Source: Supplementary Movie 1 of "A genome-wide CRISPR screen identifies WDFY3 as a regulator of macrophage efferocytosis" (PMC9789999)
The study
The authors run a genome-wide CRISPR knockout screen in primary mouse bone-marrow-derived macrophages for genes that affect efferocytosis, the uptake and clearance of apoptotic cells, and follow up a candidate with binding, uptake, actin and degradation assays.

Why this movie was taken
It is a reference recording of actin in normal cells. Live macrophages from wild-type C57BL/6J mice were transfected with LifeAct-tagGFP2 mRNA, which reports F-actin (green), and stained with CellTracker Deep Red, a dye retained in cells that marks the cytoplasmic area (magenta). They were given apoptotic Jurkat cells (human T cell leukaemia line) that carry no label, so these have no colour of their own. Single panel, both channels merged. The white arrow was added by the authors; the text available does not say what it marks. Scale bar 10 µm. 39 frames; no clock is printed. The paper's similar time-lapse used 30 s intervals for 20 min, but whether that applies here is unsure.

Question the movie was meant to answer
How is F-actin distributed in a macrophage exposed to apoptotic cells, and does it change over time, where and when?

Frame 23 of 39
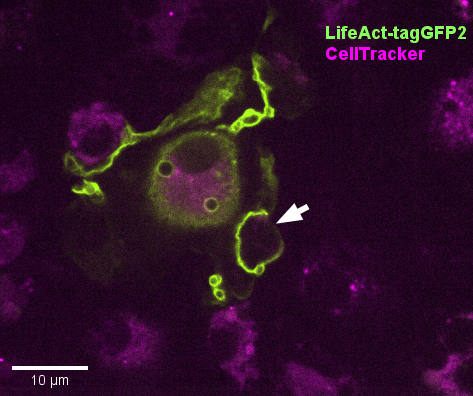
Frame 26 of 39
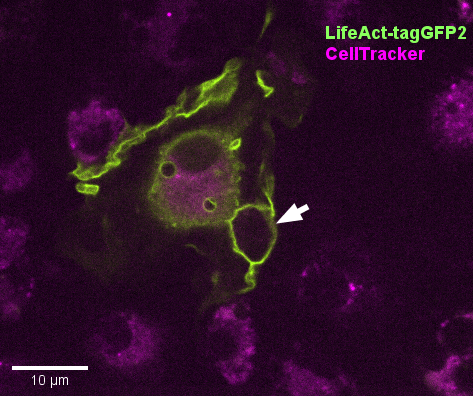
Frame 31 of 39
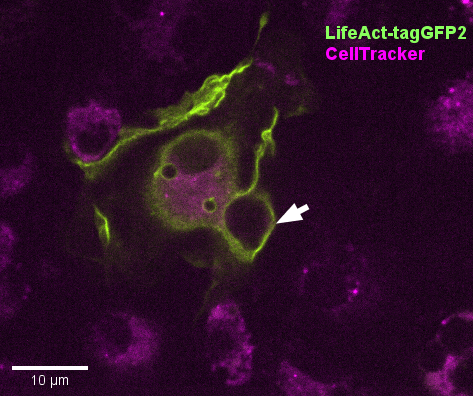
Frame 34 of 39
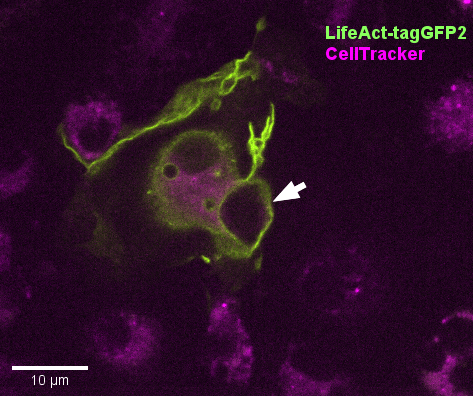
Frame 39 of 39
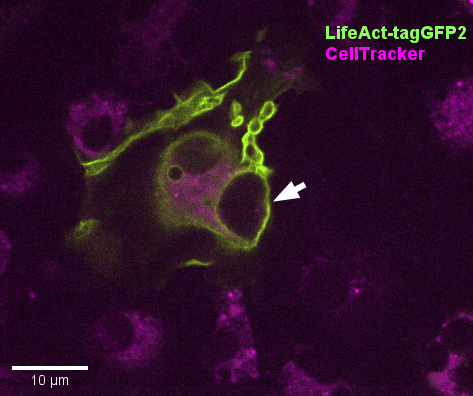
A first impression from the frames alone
The enclosed void widens after closure instead of shrinking. Seen: the void grows from roughly 6 by 7.5 µm to 7 by 9.5 µm in this section, about 50% more area, while it moves into the cell body. It also changes from a pointed teardrop to a rounder form. Known: phagosomes can gain membrane and fluid by fusion, and they later resolve and shrink. Inference: possible causes are swelling of the target, fluid entry into a spacious phagosome, flattening as the cell pulls it down, relaxation once the actin coat weakens, or a section passing nearer the target's equator. The timing fits relief of constriction, because widening accompanies thinning of the inner-wall actin.

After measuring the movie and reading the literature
Engulfed cell's outline widens in one slice
In the one engulfment filmed, the dark hole holding the dead cell looks about half again as large six and a half minutes after the macrophage closes around it, but this is a single optical slice through a moving object, so a true gain in volume is not shown.

The decisive test, volume imaging of a labelled target, cannot be run here: there is one phagosome, in one cell, in one plane. What follows claims no more than that.

A wild-type macrophage closes an F-actin ring around an unlabelled apoptotic Jurkat cell by about frame 25. Over frames 26-39, 6.5 minutes, the void inside grows by 50-55% at three thresholds, and the ring's centre line by 59%, so a thinning wall is not the cause. Another vacuole in the cell and the nucleus keep their size, which excludes zoom and whole-field focus change.

Two parts of the first account fail. The void does not become rounder: circularity and aspect ratio hold and the lower corner stays. Nor does widening closely follow actin loss. The inner wall dims mainly at frames 26-31, yet about 78% of the area gain comes later, while the outer wall brightens. Frame-to-frame changes in area and inner-wall actin do not track each other.

Growth has two phases. The first is a small, sharp-walled widening of the short axis, where relaxation or flattening is possible. After a plateau, the top edge climbs while the bottom barely moves. The top wall is blurred just before, a dim wedge gives way to dark lumen, and haze inside the void peaks at frames 32-33. The neighbouring vacuole abruptly loses focus at frames 33-34, as the area jumps, while the far one stays sharp. I infer a local shift through the plane as the phagosome is drawn against the cell body. A rigid bead changes apparent size by a similar factor through depth alone.

Evidence against this reading: most walls become broader rather than sharper from first to last frame, net haze does not fall, and a rigid sphere would need an offset of about 2.5 µm. Sectioning is therefore unlikely to explain everything. A real volume gain, about twofold, stays possible, but no vesicle is seen fusing.

The paper reports actin loss, not void size. In its Fig. 2f, one control phagosome rounds with little area change by eye, which speaks against a general effect. The other movie is a fixed bead stack and cannot test repetition. In the nearest paper opened, soft beads regain sphericity but shrink after uptake (PMC8585483).

Verdict: a correct area measurement whose cause is undetermined, most likely dominated by position in the slice; low interest without volume data.

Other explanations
1. Relief of actin constriction or re-rounding of a squeezed target (about 0.2). For: early short-axis widening coincides with the fall in inner-wall actin; soft hydrogel targets regain sphericity after uptake (PMC8585483). Against: about 78% of the gain follows after that fall, frame-to-frame changes do not track it (+0.27), the outer wall brightens, and the void does not round up. In PMC8585483 compression rises and diameter falls after completion. Untested: no actin perturbation.

2. True volume gain by fluid or membrane fusion (about 0.12). For: small actin-lined rings sit at the top at 34-39; macropinosomes fuse with phagosomes in Dictyostelium (PMC13143211); walls do not sharpen overall. Against: no ring seen opening into the void; volume would roughly double (65 to 131 µm³ if the hidden axis equals the short one, inference); macrophage macropinosomes shrink (PMC9203271). Untested: no fluid or membrane marker.

3. Swelling of the target itself (about 0.05). Untested: target unlabelled.

4. Measurement artefact from wall thinning, zoom, drift or global focus (about 0.03). Against: centre line grows as much as inner edge; controls constant.

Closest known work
NEAREST, opened in passages: PMC8585483, macrophages eating soft hydrogel beads. Same: actin constricts targets; sphericity returns after internalisation. Differs: IgG beads, 3D; after completion compression rises and diameter falls, the opposite size trend. What is left as new is only a single-plane area increase around one apoptotic cell, with no demonstrated volume change.
- PMC13143211, passages opened: Dictyostelium macropinosomes dock and fuse with phagosomes. Same: a possible source of volume. Differs: organism, cargo; no such widening in passages read.
- PMC9203271, passages opened: macrophage macropinosomes shrink by ion efflux. Opposite sign, no cell cargo.
- PMC7744523, not opened: F-actin loss around phagosomes is needed for lysosome fusion. Size not in the abstract opening.
- PMC5719076, not opened: large phagosomes are moved persistently to the nucleus. Same: inward transport.

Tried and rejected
- Wall-thickness bias: rejected.
- Zoom, drift, field focus, bleaching: none large enough.
- Rounding from teardrop: absent.
- Frame-to-frame coupling of area to inner-wall actin: absent (+0.27); the -0.77 for levels is a shared trend.
- Approach to the equator as the whole explanation: not supported by wall sharpness or net haze.
- Shrinkage of the neighbouring vacuole instead of focus loss: less likely, as its ring blurs and fills.
- Bead stack as blur calibration: half-width 571 to 435 nm as diameter goes 7.7 to 9.8 µm, but fixed, other dye, wide spread; indicative only.
- Cell-body area segmentation failed in many frames and was not used; nucleus segmentation failed in four.

